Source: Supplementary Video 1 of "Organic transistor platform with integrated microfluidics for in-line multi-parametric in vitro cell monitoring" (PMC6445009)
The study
The authors build a microfluidic chamber that can hold organic transistor sensors, grow kidney epithelial cells (MDCK II, a canine line) in it, and follow the cell layer by microscopy and electrical readings under flow, toxins or wounding.

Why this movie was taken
It belongs to the first test of flow on the cells. MDCK II-pLifeAct cells, whose F-actin is labelled with LifeAct-TagRFP (a red protein, displayed here in cyan), were grown for about 3 days at about 1.6 µL/min to form a confluent layer. The flow was then raised to 20 µL/min (shear stress 0.3 dyne/cm2) for 15 h and afterwards returned to its initial value. Single-panel widefield fluorescence time-lapse; the paper gives one image every 30 min. The file opens with a title card; the printed clock (apparently h:min:s) reads 21:59:59 in the last frame. When the flow changes on this clock is not exactly stated. Scale bar 100 µm.

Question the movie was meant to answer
Does the F-actin signal of the cell layer, in brightness or arrangement, depend on the flow applied to it, and if so on what time scale?

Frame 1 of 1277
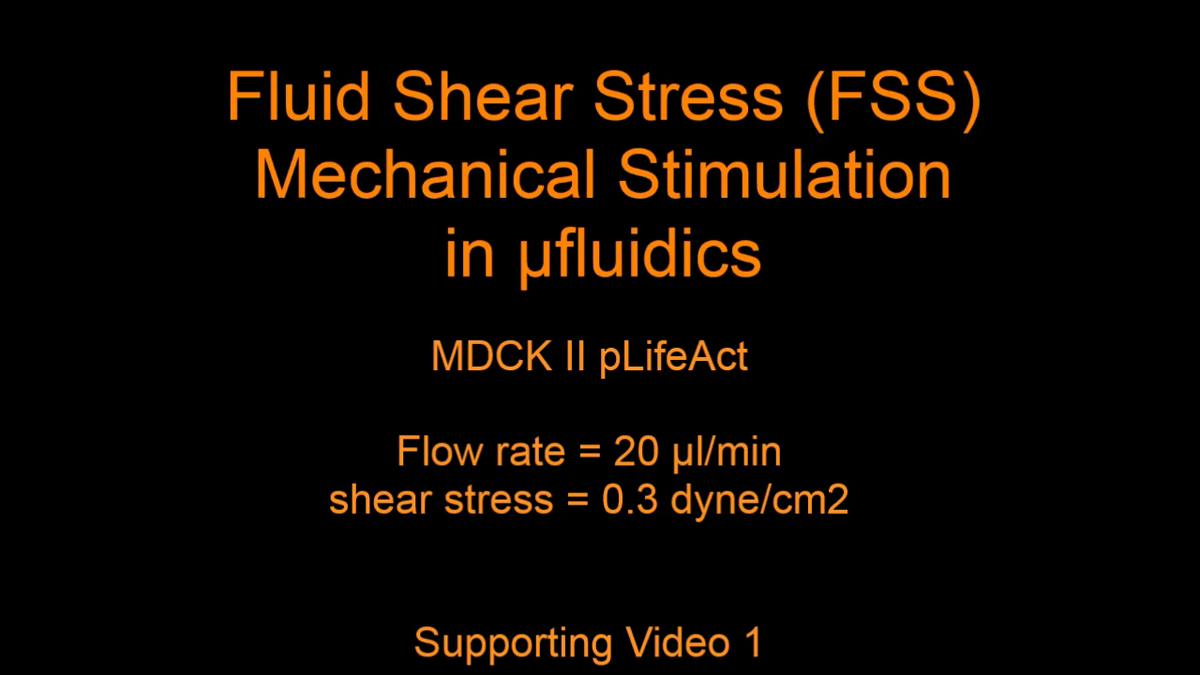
The system is a confluent sheet of MDCK II cells, a canine kidney tubule line, grown in a microfluidic channel so that medium flows over the cells' apical surface, much as filtrate passes over tubule epithelium. In MDCK layers generally, F-actin forms a belt at the cell-cell junctions, supports apical microvilli and builds stress fibres at the base, and myosin II puts much of this network under tension. LifeAct-TagRFP binds the filaments reversibly, so its pattern reports where F-actin lies; its total brightness also depends on reporter expression, cell height and focus.

In other work, renal epithelia sense flow through the primary cilium, microvilli and junctions, and sustained shear can reinforce junctional actin and thin basal fibres over hours. Here the layer, grown at about 1.6 µL/min, meets 20 µL/min for 15 h and then returns to its starting flow. The title card's 0.3 dyne/cm2 is a mild load, so I would expect signalling and remodelling rather than cells being torn away. Reversal after the step down would argue for flow dependence over steady maturation or bleaching.

This frame is only the title card, so it shows no cells, and the layer's starting actin state cannot yet be judged.

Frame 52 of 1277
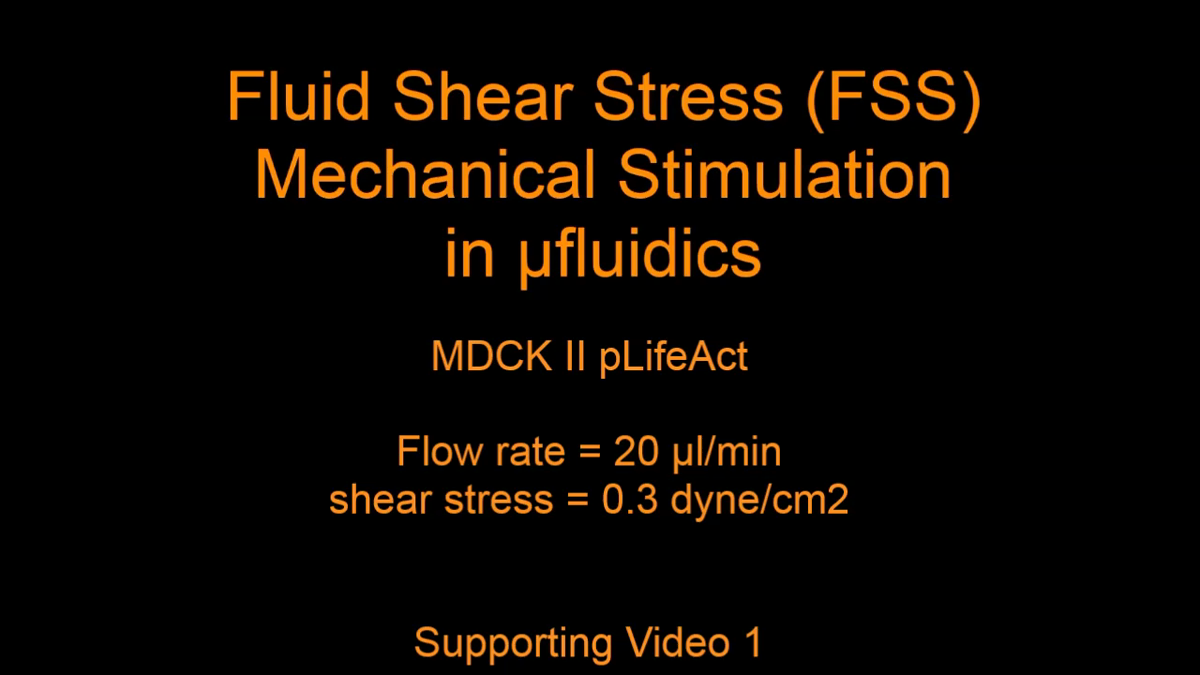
The cell layer has still not come into view: the movie holds on its title card, so these frames say nothing about the MDCK II cells or their F-actin, and no experimental time can be assigned to them. The layer's starting actin state, including how much LifeAct-TagRFP sits at junctions compared with the cell body, remains unknown. That first image will matter, because any later rise or fall in signal can only be tied to flow if it is compared with the layer before or just after the step to 20 µL/min. With one image every 30 min, the movie can follow slow actin remodelling over hours, but it will miss the calcium signals and rapid actin changes that other work places within seconds to minutes of a flow step.

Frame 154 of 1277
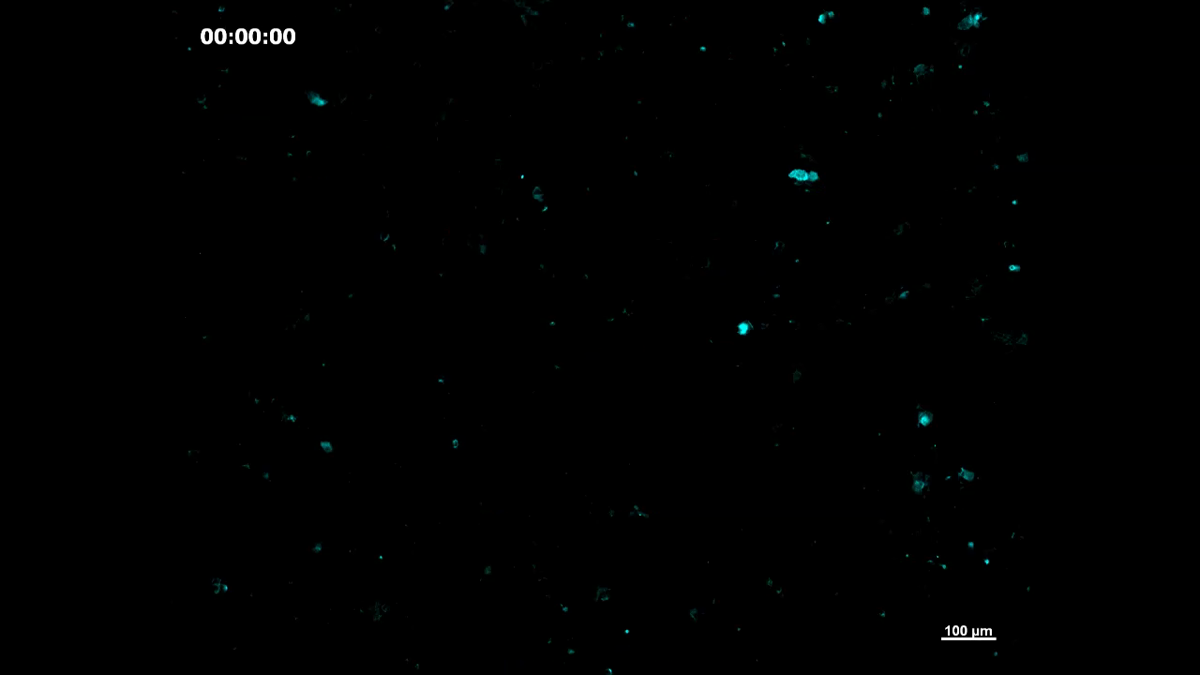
At clock zero the MDCK II layer shows very little F-actin signal: only scattered cells and small spots carry visible LifeAct-TagRFP, and no continuous junctional network joins them. A confluent epithelium should have actin belts around every cell, so most of the layer is probably present but too faint to register, and confluence cannot be confirmed here. The background stays black even when brightened, suggesting that weak signal is clipped, which could make a later modest rise look like a switch from off to on.

The few brightest bodies are mostly about 20 to 25 µm across, the size of a cell, and the largest, a close pair, spans about 55 µm. They are probably high expressers or rounded, actin-rich cells. The many smaller spots could be apical actin clusters, cell fragments or reporter aggregates.

This is the baseline for the flow question, probably at or near the starting flow, although the clock does not mark the step. A single time point shows no response yet.

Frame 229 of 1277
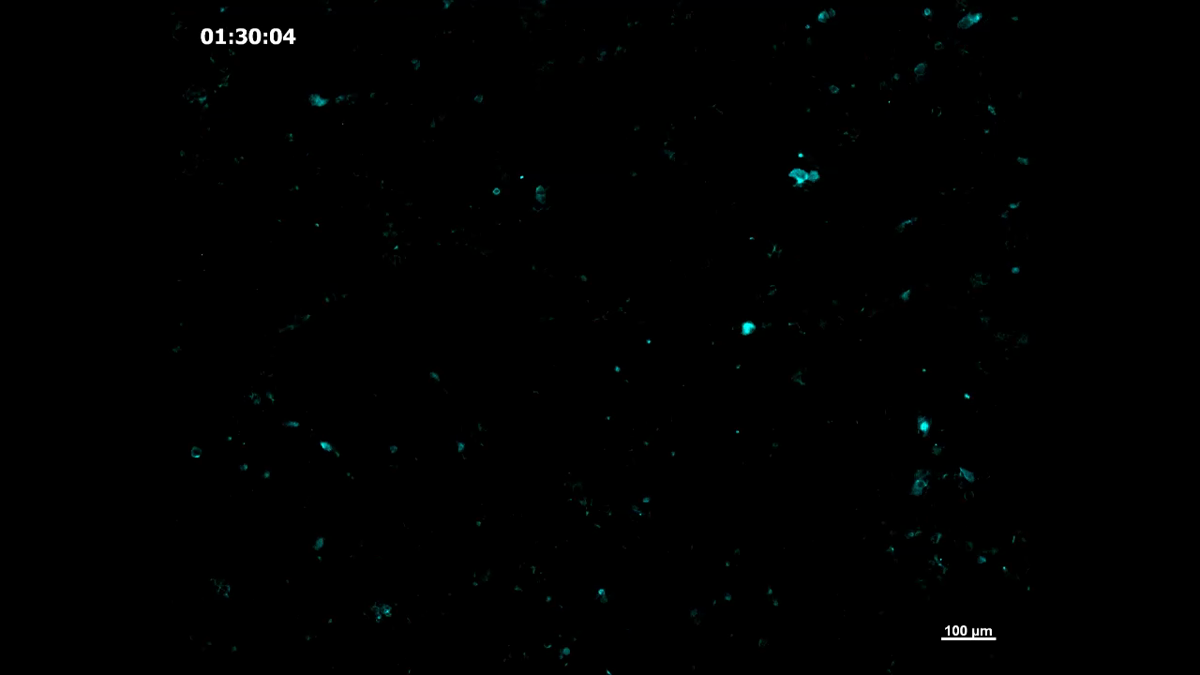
The MDCK II layer holds nearly steady for the first hour, then shows a slight, widespread gain in LifeAct-TagRFP signal at 1:30. More faint, grainy patches, some about the size of a cell, become visible in several parts of the layer, while the brightest bodies change little. Many cells probably sit just below the display cutoff, so a small rise in F-actin, cell height or focus would bring their actin-rich spots into view. One time point cannot separate these causes or establish a trend, and the clock does not tie it to the flow step.

The brightest bodies keep their places throughout, with only small shifts and shape changes, so they are held to the layer or substrate rather than carried off by flow. Many smaller spots move, reshape or vanish between images, as apical actin clusters on living cells or loosely held fragments might. Continuous junctional belts are still not visible, so no rearrangement of F-actin can be claimed.

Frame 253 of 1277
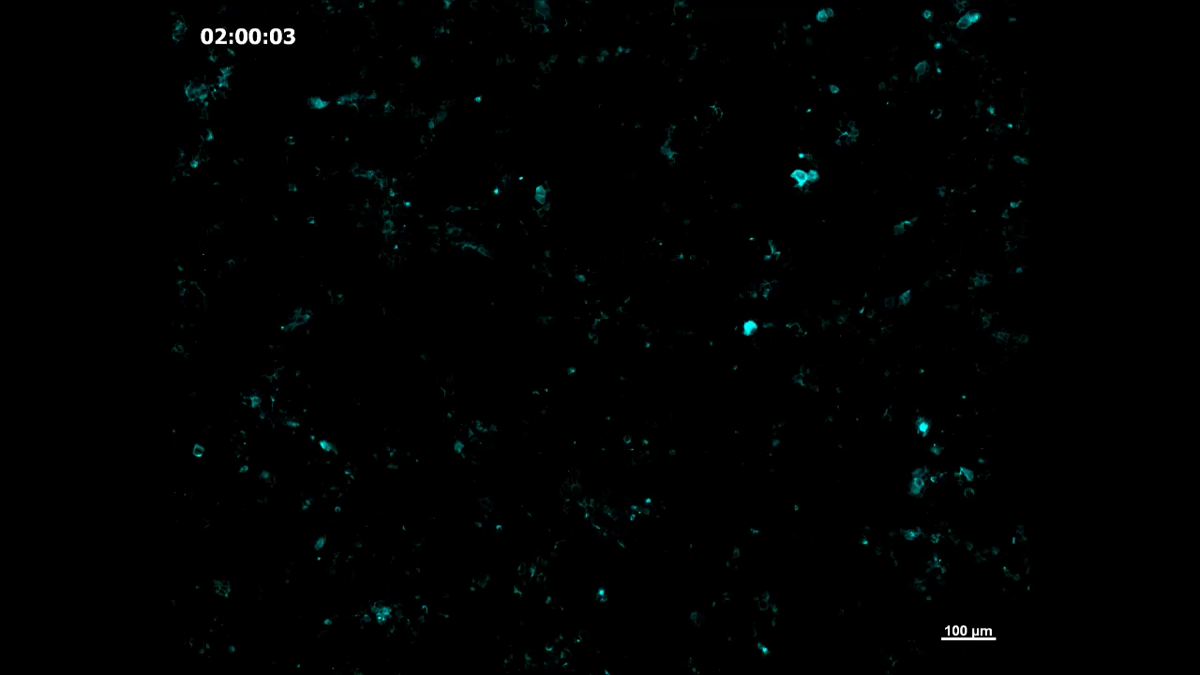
The MDCK II layer now gains LifeAct-TagRFP signal much faster than in the previous half hour, so the faint rise at 1:30 looks like the start of a trend. Cells brighten in place: where there were isolated specks, groups of neighbours now show thin outlines that enclose spaces roughly 15 to 25 µm across, about the size of MDCK cells. This is the first good sign of cortical or junctional F-actin in adjoining cells, and it supports the idea that many cells were present but below the display cutoff. The outlines are still patchy, so confluence remains unproven.

More F-actin at the cell borders, built by Rho-driven assembly under shear, could produce this within 30 min, whereas new reporter expression would probably act more slowly. Focus is a serious alternative, because one small ring has become a compact spot while outlines sharpened. The unmarked flow step also leaves the cause open.

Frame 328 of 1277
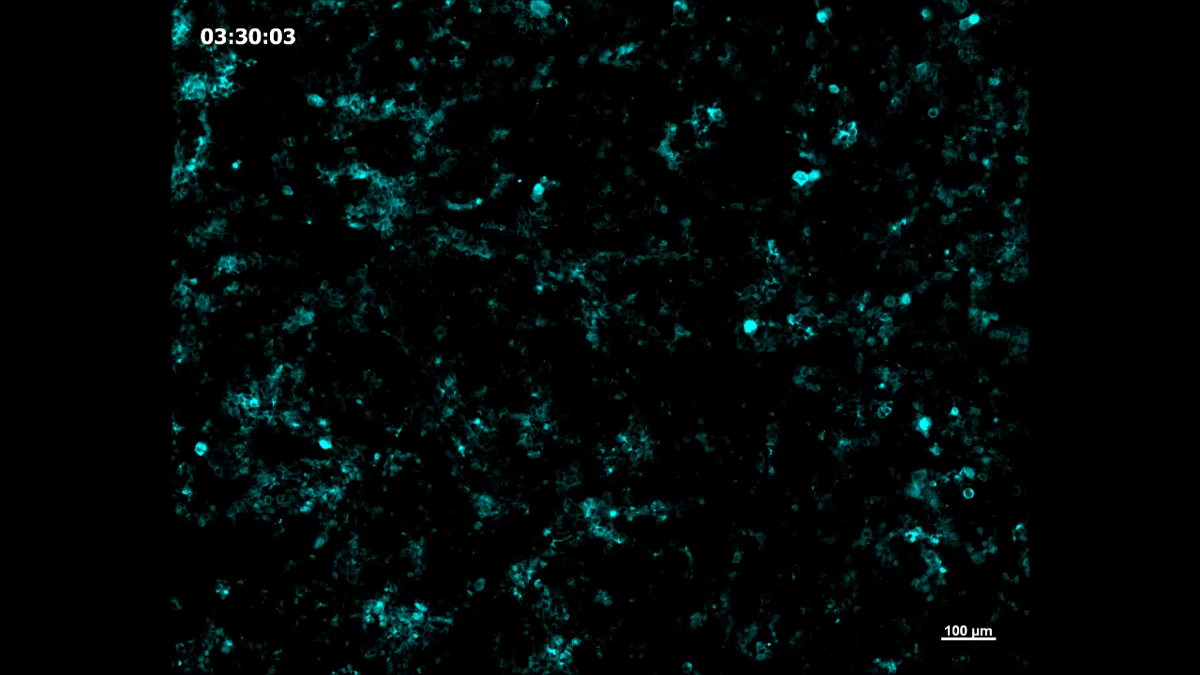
The MDCK II layer keeps gaining LifeAct-TagRFP signal at every half-hourly image, and a shared junctional network is now visible in patches. Faint groups present at 2:00 brighten in place and gain neighbours at their edges, until polygonal borders join dozens of cells about 15 to 22 µm across. Because the same cells light up where they sit, spreading or division cannot explain most of the rise. The spreading patch edges probably mark dimmer cells crossing the display cutoff, but the dark areas could still be low expressers or gaps.

LifeAct does not brighten when it binds actin, so recruitment to borders should drain the cytosol. Here many cell interiors brighten too, suggesting more reporter, taller cells, more apical actin or better focus as well as junctional assembly. A climb lasting two hours makes reporter production and maturation more plausible than I allowed earlier. The pace suits slow shear-driven remodelling, but without the flow step marked, recovery or focus drift remains possible.

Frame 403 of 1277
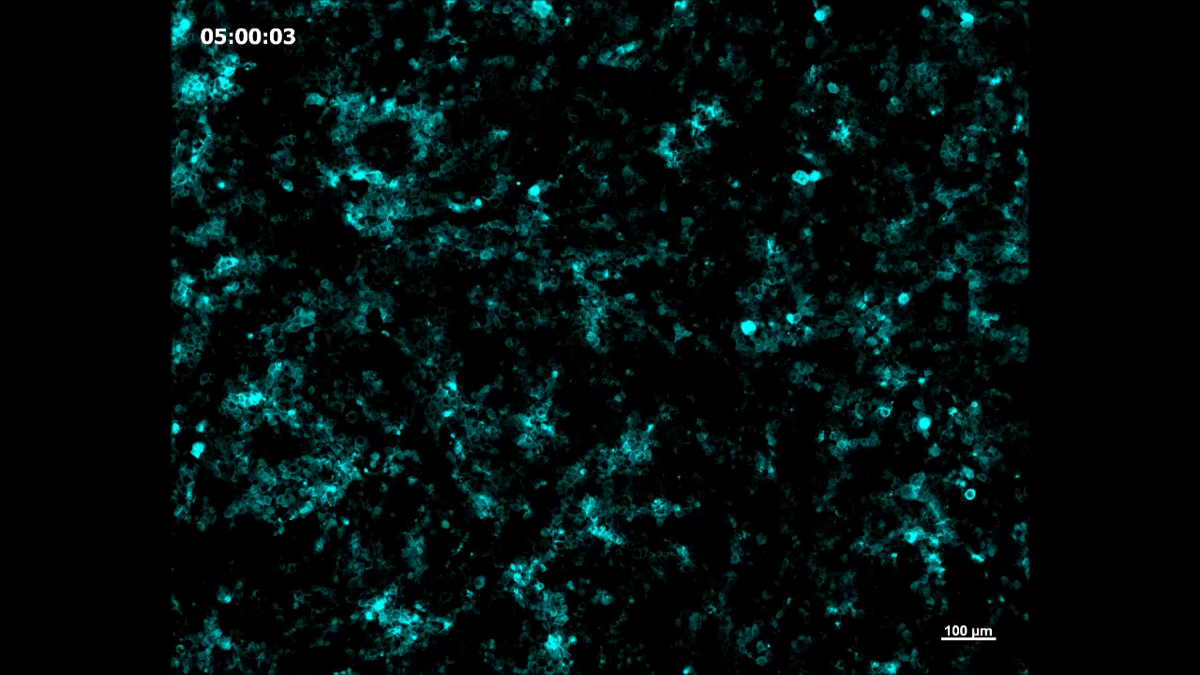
The MDCK II layer keeps gaining LifeAct-TagRFP signal at 4:00, 4:30 and 5:00, with no plateau, so the rise has now lasted at least three hours. Cells already outlined brighten in place, and patches that were separate become linked by newly visible polygonal neighbours, which strengthens the case for one largely continuous epithelium with uneven reporter levels. Borders and interiors still brighten together, so a higher reporter or total F-actin signal per cell fits better than simply moving actin to junctions. The polygons show no clear stretching or shared alignment, as might be expected at this low shear.

Focus drift looks less likely now, since outlines stay similarly sharp and a small ring stays a ring while its surroundings brighten. Slow shear-driven actin assembly or rising reporter expression remain open, and the flow step is still unmarked.

One bright, rounded body at a patch edge disappears between 4:00 and 4:30, probably a loosely held or extruded cell washed away, so not all these bodies are firmly attached.

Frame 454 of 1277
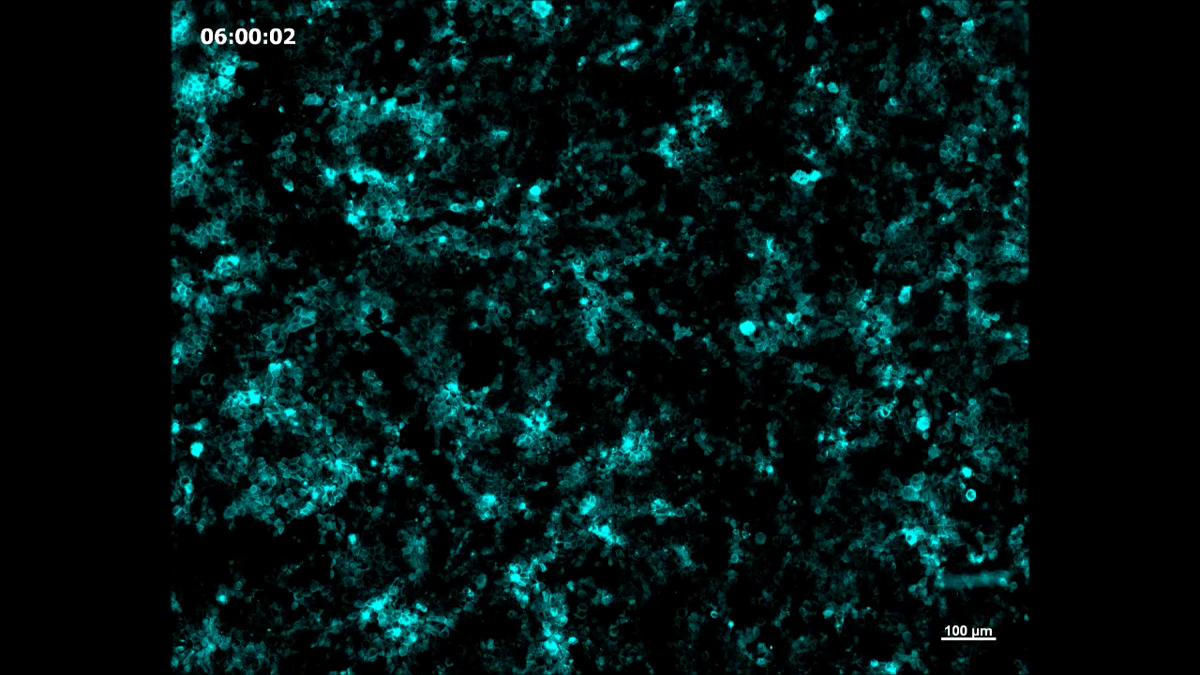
The MDCK II layer is still gaining LifeAct-TagRFP signal through 5:30 and 6:00, now for more than four hours, so a fast response to a flow step cannot explain all of it. The two half hours bring nearly equal gains, so the climb is not yet slowing. Cells fill in between patches that were already outlined, and borders and interiors brighten together, keeping both more F-actin and more reporter per cell possible. The polygons still do not elongate or align.

Some dark areas about 100 µm across keep their edges while cells around them brighten. They may be clones of low expressers or real gaps; if they are gaps, cells are not visibly closing them.

At 6:00 a blurred streak about 130 µm long appears, probably a detached cell or fragment carried past during the exposure, which would hint at the flow axis. Beside the persistent ring, a cell that was irregular and moderately bright at 5:00 and 5:30 becomes compact, round and bright by 6:00. It could be rounding up for mitosis or beginning to leave the layer, since both draw cortical actin into a tight shell.

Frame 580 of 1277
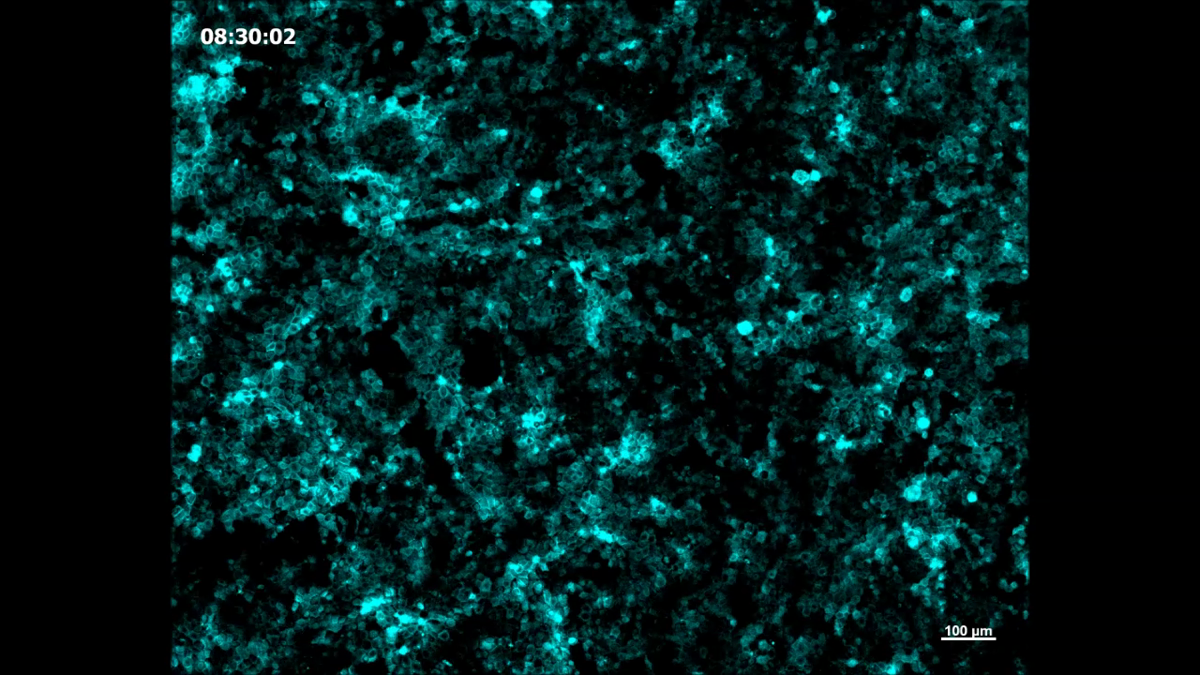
The MDCK II layer keeps gaining LifeAct-TagRFP signal through 8:30, but unevenly. Dim cells between patches continue to emerge as polygons, while several of the brightest clusters hold steady or fade slightly, so the layer becomes more even. A simple increase in exposure would not do this. Low expressers may be catching up while bright cells spread, lose F-actin or bleach, and small focus changes could contribute. The climb has now lasted about six and a half hours, which keeps slow reporter accumulation or layer maturation as plausible as a response to shear.

Neighbouring cells shift and change shape slightly, but no shared alignment emerges.

Two dark areas, roughly 75 to 100 µm long, now stand out with clear borders and do not visibly shrink over two and a half hours. MDCK cells usually migrate into open space, so these may hold unlabelled cells, though real gaps that are blocked or poorly adhesive remain possible.

The 6:00 streak is gone by 6:30, supporting a passing object.

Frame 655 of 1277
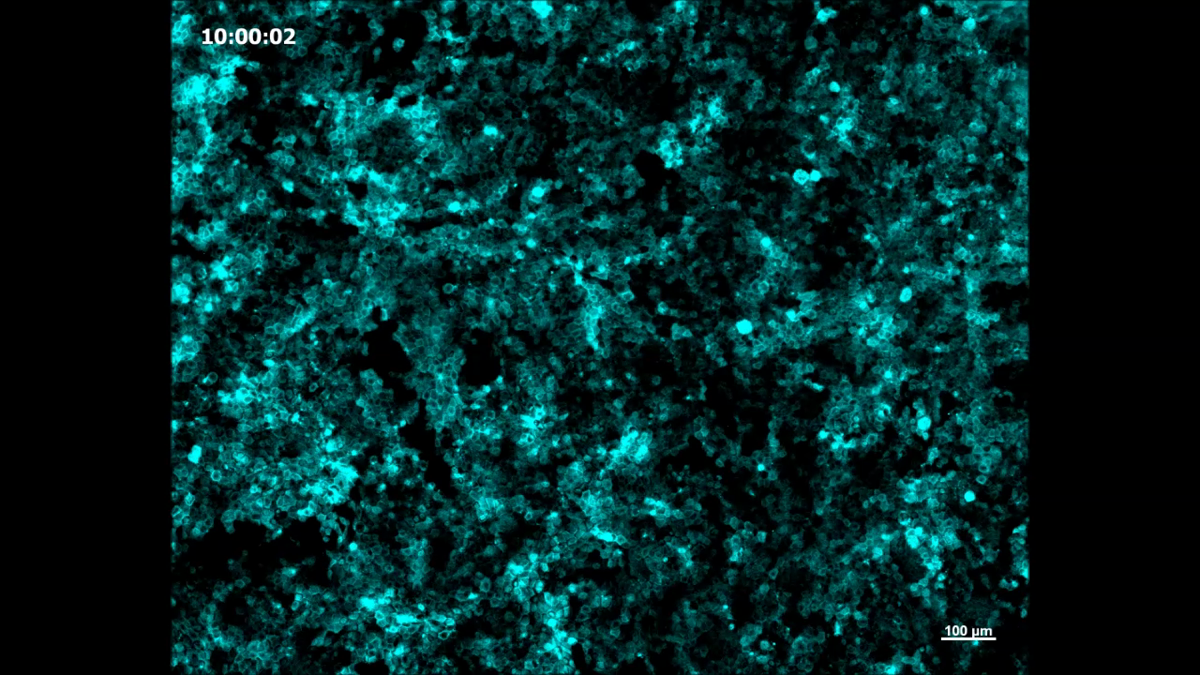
The MDCK II layer continues to gain LifeAct-TagRFP signal in uneven steps: clearly between 8:30 and 9:00, hardly at all up to 9:30, then again by 10:00. The rise has now lasted more than eight hours. Dim cells between the bright clusters become visible in place and join up. Their interiors gain proportionally more than their borders, still favouring more reporter, taller cells or more apical actin over simple transfer to junctions.

Individual neighbours also rearrange: a compact bright row in one cluster loosens at 9:30 and leaves a single bright body by 10:00. Junctions in MDCK sheets are remodelled as cells jostle, so such local exchange is expected even without flow. The sharpness of the polygonal network hardly changes, so a large focus shift is unlikely. The layer still shows no shared alignment.

A separate ring, about one cell wide, appears by 9:30 and persists at 10:00, perhaps a cell rounding for mitosis or a loose cell settling. The two sharply bordered dark areas remain largely unfilled. A reversal after the flow steps down would still be the strongest evidence for flow dependence.

